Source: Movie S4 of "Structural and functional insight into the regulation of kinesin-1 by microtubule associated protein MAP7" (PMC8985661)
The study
The authors use cryo-electron microscopy and single-molecule imaging of purified proteins to ask how the microtubule-associated protein MAP7 binds microtubules and how it affects the motors kinesin-1 and dynein.

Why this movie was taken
It belongs to experiments in which full-length kinesin-1 and the dynein-dynactin complex are assembled together onto the adaptor BicDR1, so that two motors of opposite direction (kinesin towards microtubule plus ends, dynein towards minus ends) are linked. The paper tests these assemblies without MAP7 and with 10 nM MAP7. This is a cell-free assay. Left panel: kinesin (cyan); middle: dynein complex (magenta); right: merge, where spots carrying both colours appear whitish. No separate microtubule channel is shown. The printed clock runs from 0 to 134 s over 200 frames; scale bar 16 µm. The visible labels do not say which MAP7 condition is shown, or whether it changes during the movie, and do not mark microtubule polarity.

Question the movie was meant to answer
How do spots containing kinesin, dynein or both move along microtubules, and does MAP7 affect the motion of those containing both?

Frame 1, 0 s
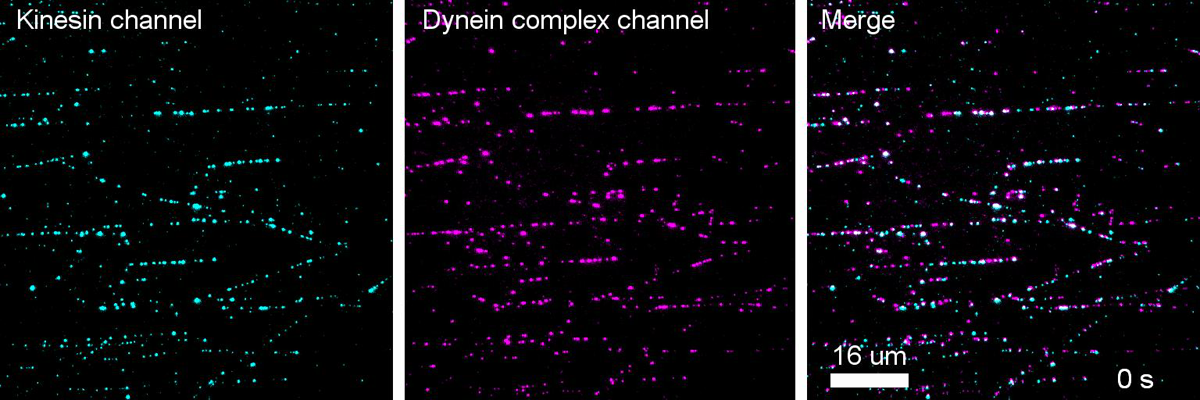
Purified motors have landed on microtubules and decorate them: kinesin and the dynein complex both fall into straight rows of spots that trace filaments otherwise unseen, while scattered spots off these rows are probably proteins stuck to the glass. From other work, full-length kinesin-1 and dynein each fold into autoinhibited states. Dynactin plus an adaptor such as BicDR1 opens dynein for long minus-end-directed runs, and kinesin-1, once active, steps toward the plus end. Both burn ATP to walk. Because BicDR1 can also hold kinesin, one assembly can carry opposing motors, as many cellular cargoes do.

The experiment asks which way such an assembly goes, and whether MAP7 shifts the balance. MAP7 is known to bind along the lattice and tether kinesin-1 to it, so it could favour kinesin, although its own binding site partly overlaps kinesin's.

At 0 s, single rows contain kinesin-only, dynein-only and dual-signal spots, so the populations share the same tracks. Dual spots are candidate co-complexes, but motors crowded closer than the optical resolution would also overlap. The largest, brightest spots probably hold several motors. One frame shows occupancy only: direction, speed and whether the motors are active must come from later frames, as must any hint of MAP7's effect.

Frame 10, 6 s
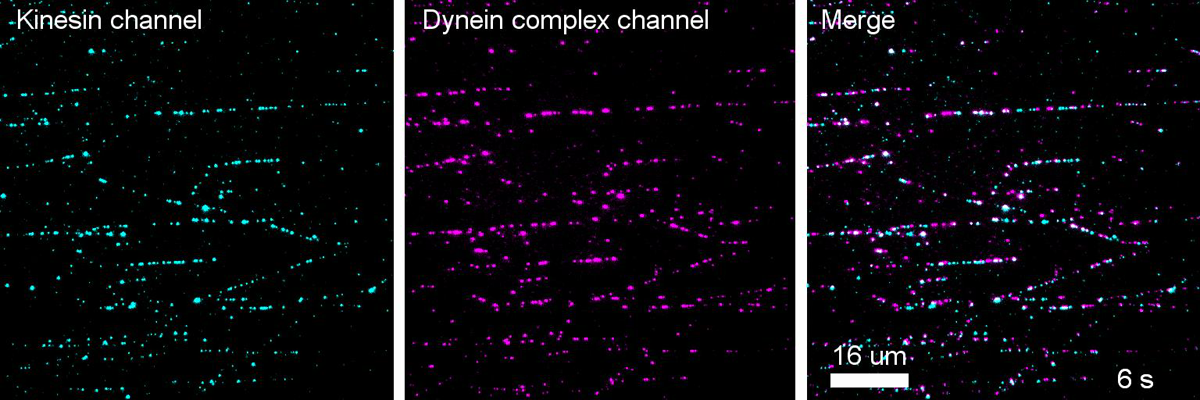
Kinesin-1 and dual-signal assemblies are already walking, and on each filament nearly all of them go the same way. Over 6 s about a quarter of the kinesin-only and dual spots travel more than 0.6 µm, while most dynein-only spots stay put. Proteins stuck to the glass do not shift, so this is stepping, not drift. Kinesin-1 is known to step only toward plus ends, so the kinesin-only runs point out the plus end of each track, and the dual assemblies beside them travel in kinesin's direction.

On the filament at the left edge of the network, walkers head for the bright dual assembly at its inner end, which is therefore probably a plus end. Near the centre, a large dual spot advances roughly 2 µm along the oblique filament, about 0.3 µm/s and without visible reversal; a smaller dual spot behind it covers about 1.8 µm. In other assays active kinesin-1 is often faster, so drag from bound dynein or crowding may slow them. The parked majority could be autoinhibited, crowded or held by opposing pull; these cannot be told apart, and MAP7's role cannot be judged.

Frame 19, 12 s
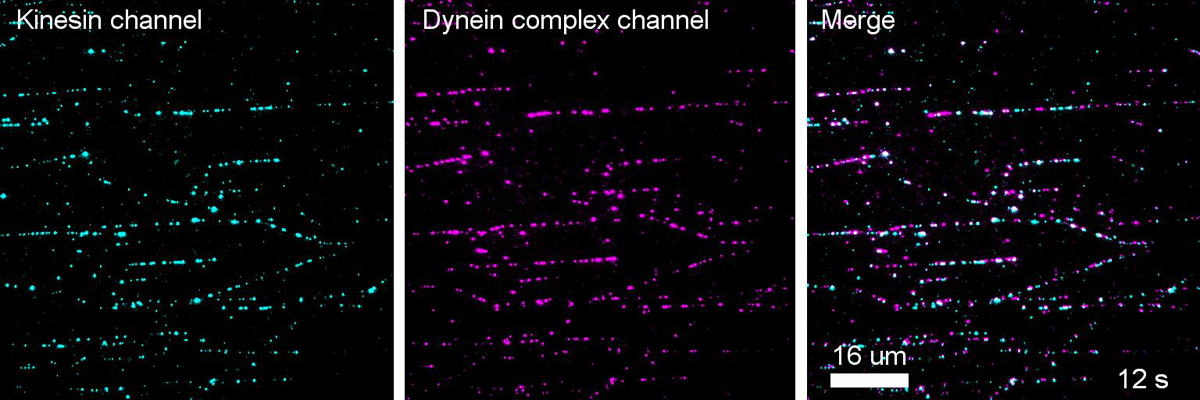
Dynein shows the opposite traffic for the first time: from about 6 s a dynein-only spot runs along the row left of the central crossing at nearly 2 µm/s, covering more than 10 µm by 12 s, against the kinesin-only and dual walkers on that row. An activated dynein complex heading for the minus end would do this, and it supports reading the kinesin runs as plus-end-directed.

The large dual assembly near the centre gains another 1.8 µm at about 0.3 µm/s, and the smaller dual spot behind it about 1.5 µm, both without reversal. Both carry dynein yet keep to kinesin's direction.

At the near end of the long upper filament, a dual spot lands at about 6 s beside the dynein patch and moves roughly 3 µm inward, away from that end, which is therefore a likely minus end. Kinesin on the far part of the same line walks the other way, toward the middle, so this line is probably two filaments meeting with their plus ends facing each other. Most dynein-only spots stay parked, and nothing yet isolates MAP7.

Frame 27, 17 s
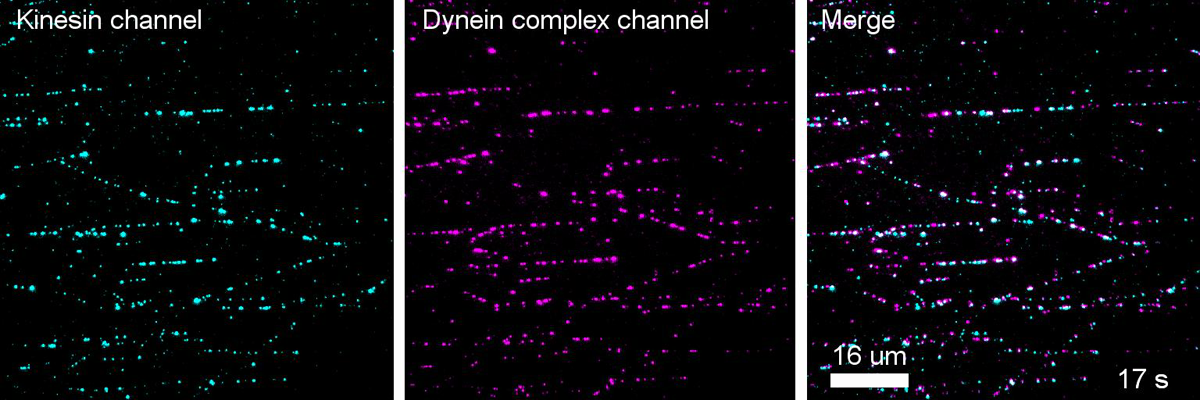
A bright dual-signal assembly lands on the curved filament at about 14–15 s and starts walking almost at once. It appears in the gap between the bright assembly at the left and the central crossing, just behind a parked dual spot, and moves toward the crossing at about 0.4–0.5 µm/s, in the same direction as the other kinesin-bearing walkers on that track. The parked dual spots around it were there before and keep their places, so binding of one assembly explains the change better than a whole loaded microtubule settling.

The first large dual assembly, farther along and close to the crossing, gains about another 1.5 µm, as does the smaller dual spot following it. On the left-edge filament a dynein-only spot starts out the other way at about 12 s and moves roughly 3 µm from the plus-end side, about 0.5 µm/s.

At the left-centre crossing, a short dynein-rich segment swings briefly out of line at 13–16 s, as a loosely held filament end would. Most motors elsewhere stay bound in place, and MAP7's effect cannot be inferred.

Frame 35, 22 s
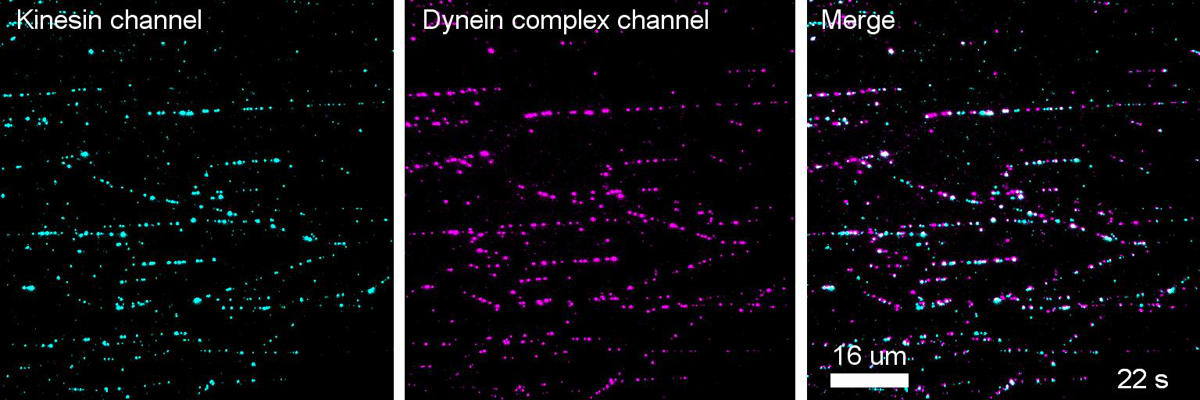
The newly landed dual assembly walks steadily along the curved filament, gaining about 2 µm at 0.4 µm/s, and passes a parked dual spot at about 20 s without carrying it along. That one assembly moves while a neighbour on the same line stays fixed means that the motors step along the lattice; a gliding filament would have carried both. The stretch nearest the left cluster thins out partly because kinesin spots there also walk forward.

The first large dual assembly, nearer the crossing, advances about another 1.6 µm at its usual 0.3 µm/s. Both therefore run in the direction of the kinesin-only spots despite their dynein.

On the left-edge filament a dual walker reaches the bright inner-end assembly at about 20–21 s and stops there, as a kinesin-led assembly would at a plus end. The dynein-only spot on the same filament keeps going outward, so the two motors use one track in opposite directions. Most other spots, especially dynein-only ones, stay parked, and MAP7's influence cannot be read.

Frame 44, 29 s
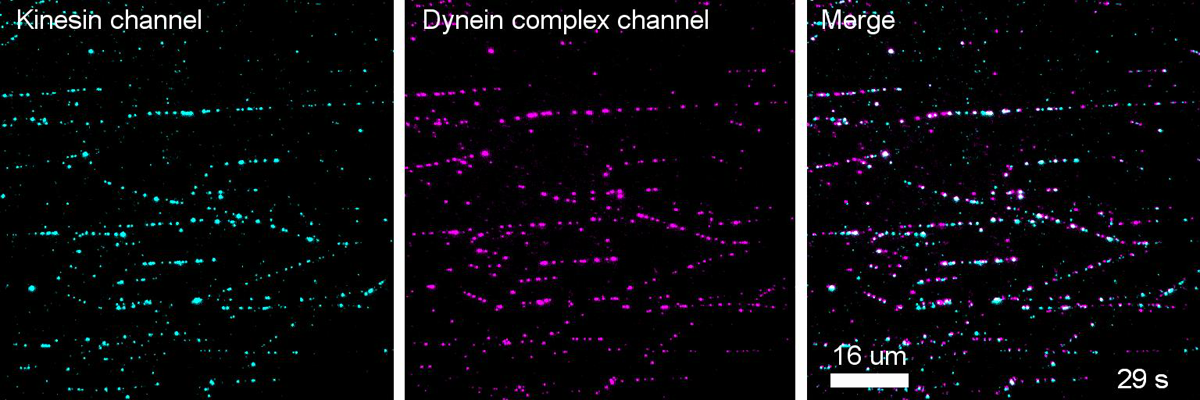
The second dual assembly on the curved filament almost stalls while others on the same track keep walking. It gains only about 1.3 µm in 7 s, most of it before 25 s, then hardly moves until 29 s, still short of the parked kinesin-rich group ahead. The first large assembly meanwhile covers roughly another 2 µm at an unchanged 0.3 µm/s, and the smaller dual spot behind it about the same. The pause therefore belongs to this assembly, not to the filament. A brief contest with its own dynein, a stuck motor or an unseen obstacle could each cause it.

At about 26 s a dual spot appears on the sparsely loaded outer stretch of the long upper filament and walks inward toward the dynein patch, in the direction of the other kinesin-bearing spots. From about 25 s a dynein-only spot also stays bound just behind the kinesin-rich group, probably by landing.

Most dynein-only spots remain stationary. The dual spots that do move still follow kinesin, while MAP7's part in this is unresolved.

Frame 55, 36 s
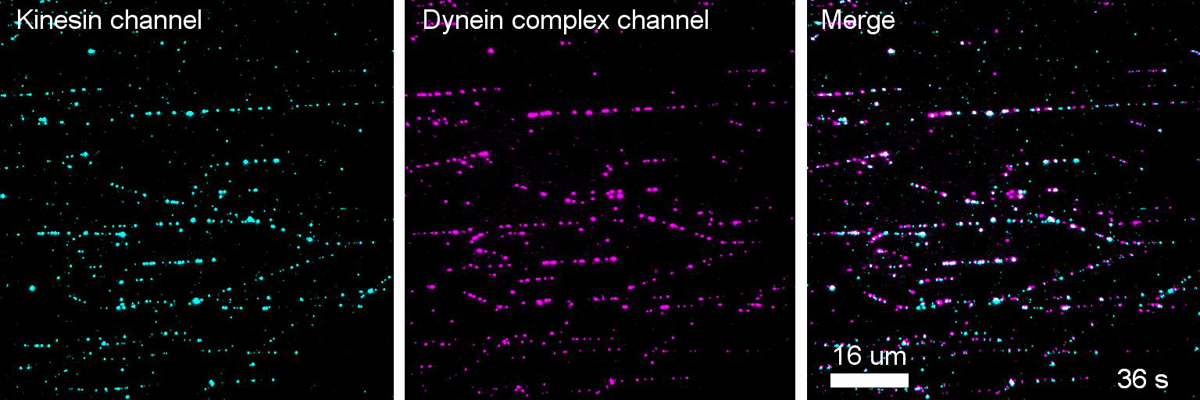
The second dual assembly resumes walking: it creeps about 0.5 µm until 32 s, then covers roughly 1.8 µm by 36 s, about 0.4 µm/s, and reaches the back of the parked kinesin-rich group. Its kinesin signal fluctuates while its dynein signal stays about the same, so nothing shows a lasting loss of motors that would explain the restart. Recovery to its earlier speed in the same direction is what an assembly does when a temporary hold-up gives way, whether that was its own dynein or a block on the track.

The first large dual assembly nears the central crossing at an unchanged pace, after more than 10 µm without visible reversal.

At the near end of the long upper filament, dynein spots form an almost continuous patch that stays put while the dual walker approaches from the outer stretch. Bound but inactive dynein would look like this; the few dynein spots that do run cover micrometres in seconds. MAP7's effect is not revealed.

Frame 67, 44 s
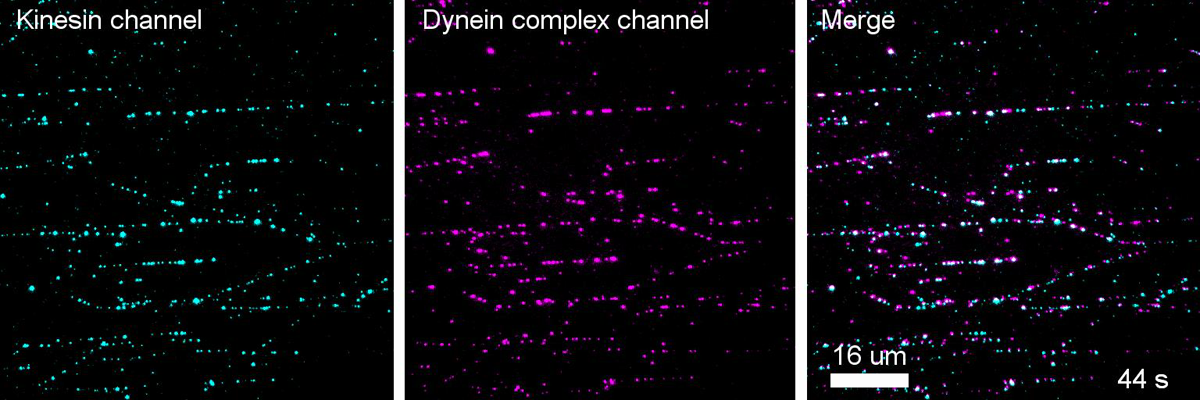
Two dual assemblies meet different obstacles. The second walker on the curved filament runs into the parked kinesin-rich group and works its way through, gaining about 2.6 µm in 8 s at roughly 0.3 µm/s, only slightly slower than before. The spots overlap as one compact cluster while it does so, but the parked members keep their places, so they neither stop it nor travel with it. The first large assembly reaches the crossing with the horizontal filament at about 40 s and stops, after about 13 µm at 0.32 µm/s. An intersection is a plausible barrier, because motors can bind both filaments there; this is a guess.

On the row left of the crossing, a dynein-only spot runs outward from about 33 s until 44 s at roughly 0.9 µm/s, against the kinesin-bearing walkers. The kinesin signal beyond the dynein patch on the upper filament belongs to the dual walker coming in from the outer stretch.

Most dynein-only spots stay parked, and nothing isolates a MAP7 effect.

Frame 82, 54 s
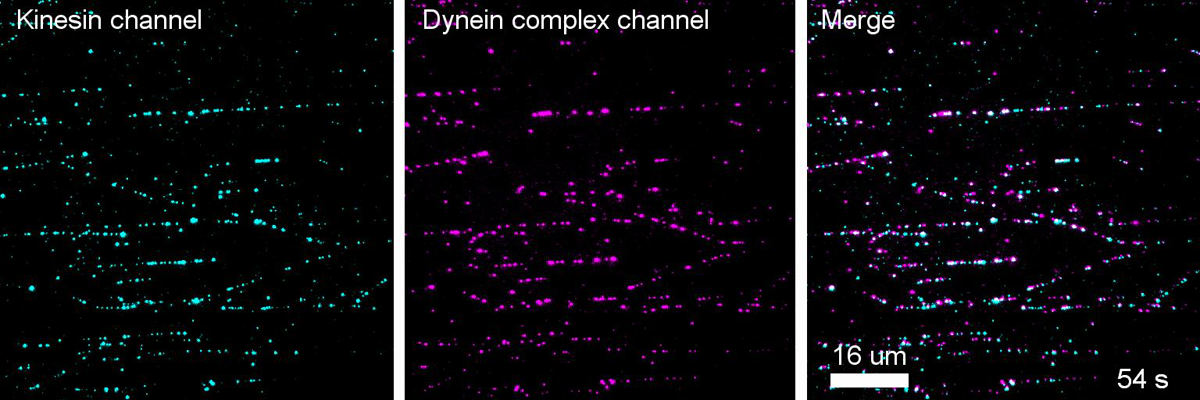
The second dual assembly gets past the parked kinesin-rich group and walks on. It emerges at the front at about 48–50 s as a smaller dual spot, with less than half the kinesin signal it carried before, and keeps heading for the central crossing at 0.3–0.4 µm/s, while the parked spots stay behind. The compact cluster thus opens because a walker leaves it, not because the track lifts away. Leaving motors behind in the group would explain the smaller size; bleaching alone would hardly act so fast.

The first large assembly remains at the crossing. On the short filament right of centre, kinesin-rich spots walk slowly toward its far end and bunch up against the fixed outermost spot, as expected at a plus end. On the long upper filament, the dual walker that came in from the outer stretch moves about 3 µm inward straight through the dynein patch, so immobile dynein on the lattice does not bar its way.

Movement still follows kinesin, with dynein aboard, and MAP7's influence is unreadable.

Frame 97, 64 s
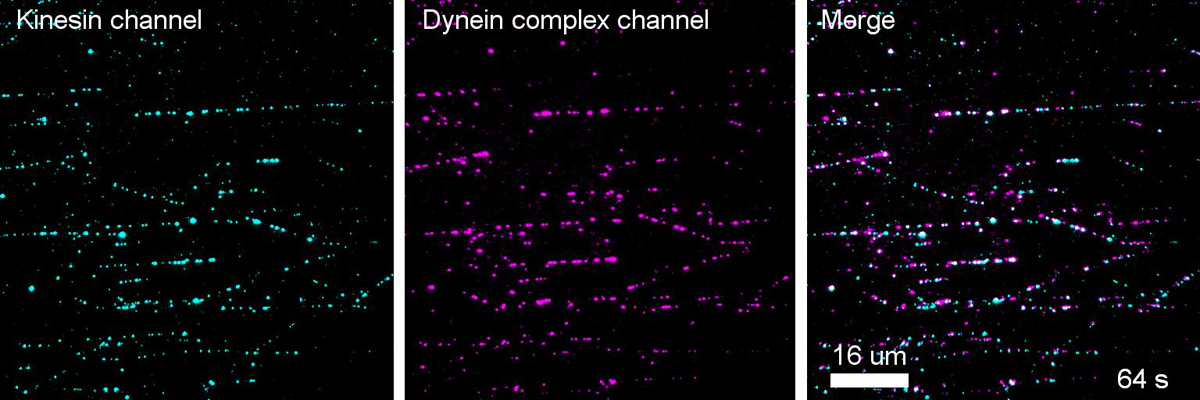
Kinesin-led assemblies keep feeding the filaments' plus ends. The smaller dual spot that left the kinesin-rich group crosses the open stretch of the curved filament, about 3.6 µm in 10 s at 0.4 µm/s, and another dual spot ahead of it closes on the crossing. Their passengers therefore do not hold still; the parked spots around them do.

On the row below centre, a dual spot walks about 4 µm to the outermost assembly and joins it by 62–63 s; that end assembly grows brighter for kinesin without moving. On the left-edge filament, two dual assemblies arrive from the outer side from about 56 s and head for the bright inner end.

Dynein-only spots run the other way at about the same time: one on the row left of the crossing (55–61 s) and one on the row below centre from 59 s, each near 1 µm/s. So dynein is active here, yet the spots that also carry kinesin go with kinesin. The largest dual assemblies near the central crossing stay bound in place. MAP7's role is unresolved.

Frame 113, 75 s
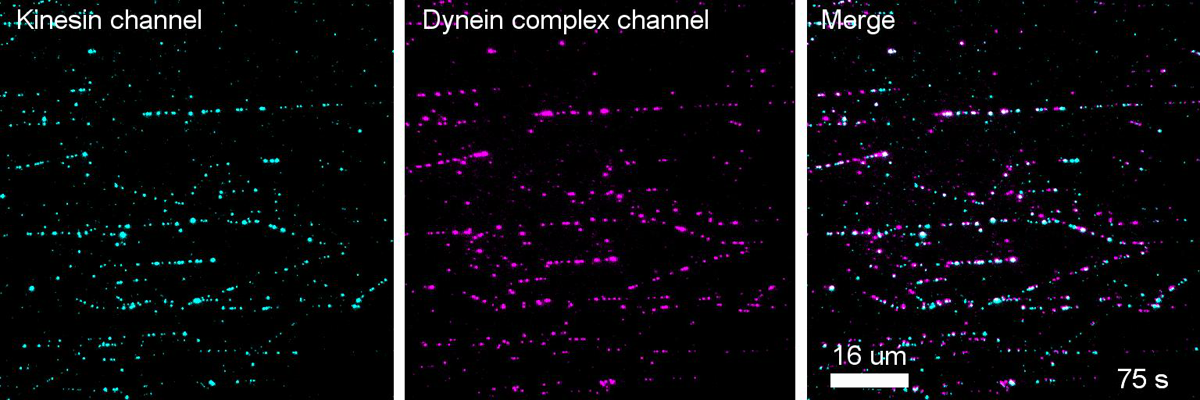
The large dual assembly held at the central crossing changes track. At about 66 s, after some 26 s without net travel, it leaves along the horizontal filament that crosses there and by 75 s has moved about 2 µm toward the large dual spot at that filament's end. Other kinesin-bearing spots on the horizontal filament walk the same way, so the assembly most likely switched filaments and again follows kinesin; an assembly with several motors can hold both tracks at an intersection. A kinesin-rich spot remains behind at the crossing.

The smaller dual spot on the curved filament covers another 4 µm at 0.4 µm/s. On the left-edge filament the two incoming dual assemblies advance roughly 4 µm toward the inner end.

At the near end of the upper filament a dual spot moves about 2.5 µm inward through the dynein patch, which stays still. On the row below centre the kinesin-rich group spreads as its members walk at unequal speeds. Parked single-signal spots remain common, and no MAP7 effect can be isolated.

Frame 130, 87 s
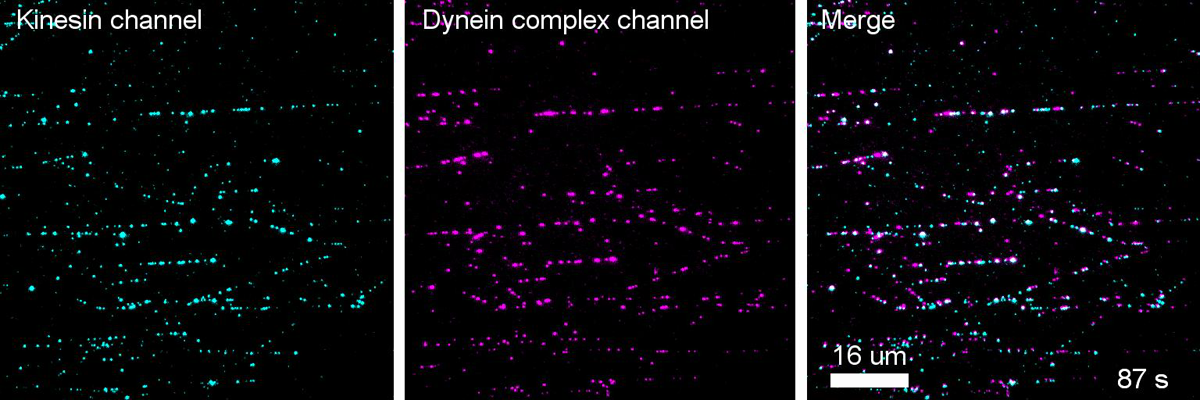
Two dual assemblies travel along the left-edge filament toward its bright inner end, each covering about 3.5–4 µm in 12 s, near 0.3 µm/s, and the rear of the row draws in behind them. They move in the direction of the kinesin-only spots on this track and opposite to its earlier dynein-only run, so the inner end is a plus end and kinesin is the likely driver, with dynein as passenger. Dynein packed there need not have walked in under its own power.

The large assembly that left the crossing continues along the horizontal filament for roughly 3.5 µm at 0.3 µm/s, passing parked kinesin spots. The smaller dual spot on the curved filament gains nearly 5 µm and reaches the crossing by 87–88 s.

On the short filament right of centre, the rear kinesin-rich spot walks about 2 µm and merges with the fixed one at the far end, so the pair becomes one by arrival rather than loss. On the upper filament, kinesin keeps moving inward from both sides while the dynein patch stays still. MAP7's contribution cannot be separated out.

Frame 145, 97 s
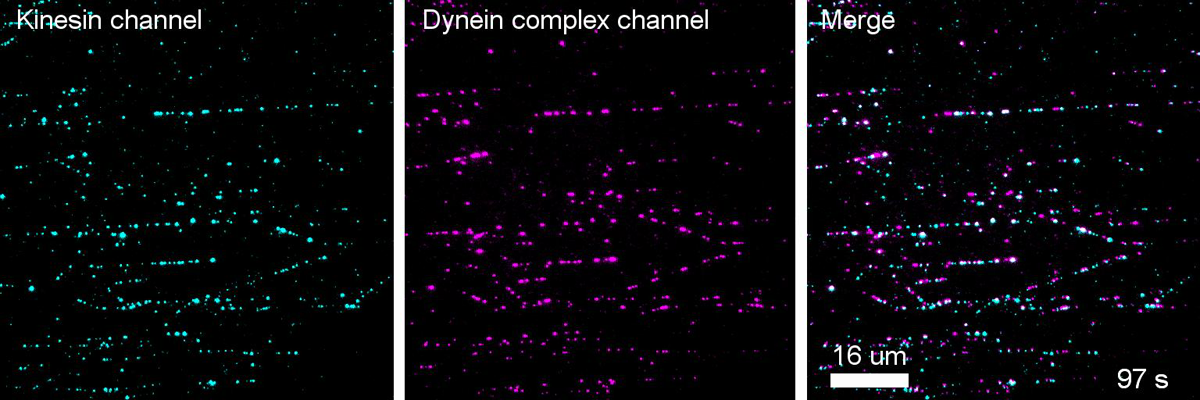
Kinesin-bearing assemblies go on moving toward plus ends on several tracks. On the left-edge filament the two dual assemblies advance about 3 µm more, the leading one closing on the packed dynein just behind the fixed inner end; the shortening of the row is their travel. On the horizontal filament the large assembly that left the crossing covers another 3 µm at 0.3 µm/s, so the bright spot that seems to vanish from its old place has walked on toward the large end assembly.

Kinesin also gains along the row from the left-centre crossing as small kinesin-only and dual spots walk along it toward its inner end. The smaller dual spot from the curved filament stops at the crossing at about 88 s, where the large assembly also halted earlier, which again suggests that the intersection holds motors up.

From about 87 s a dynein-only spot runs outward along the far part of the upper line at roughly 1.1 µm/s, covering about 10 µm against the kinesin traffic. It is a fast, active dynein without detectable kinesin. MAP7's effect is still unresolved.

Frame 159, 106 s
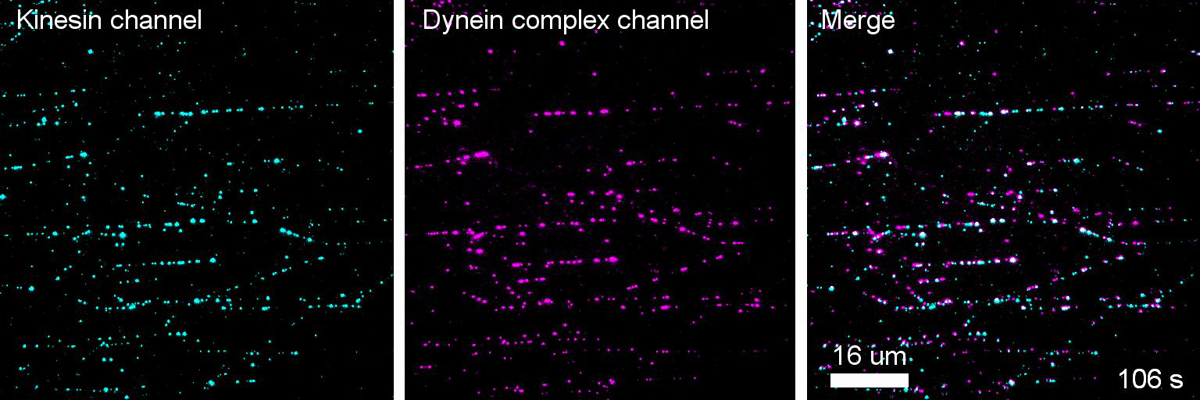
The leading dual assembly on the left-edge filament reaches the bright inner end at about 105 s and stops there, while the second slows behind it. Its arrival closes the gap in the packed dynein, so dynein gathers at this plus end at least partly as a passenger of kinesin-led assemblies. Dynein that stays bound there without running back is probably inactive or held.

The large assembly on the horizontal filament gains about another 2 µm and is now close to the end spot. Near the crossing, a compact kinesin-rich group on the curved filament spreads into a short chain as kinesin spots walk forward from it at unequal speeds. On the row below centre, dual and kinesin spots likewise walk slowly toward the fixed outermost assembly.

On the short filament right of centre, a dynein-rich train with little kinesin leaves a parked dual spot from about 99 s toward the far, kinesin-rich end; dynein moving that way is probably being carried. On the upper line the dynein-only runner continues outward at about 1 µm/s. MAP7's effect remains undecided.

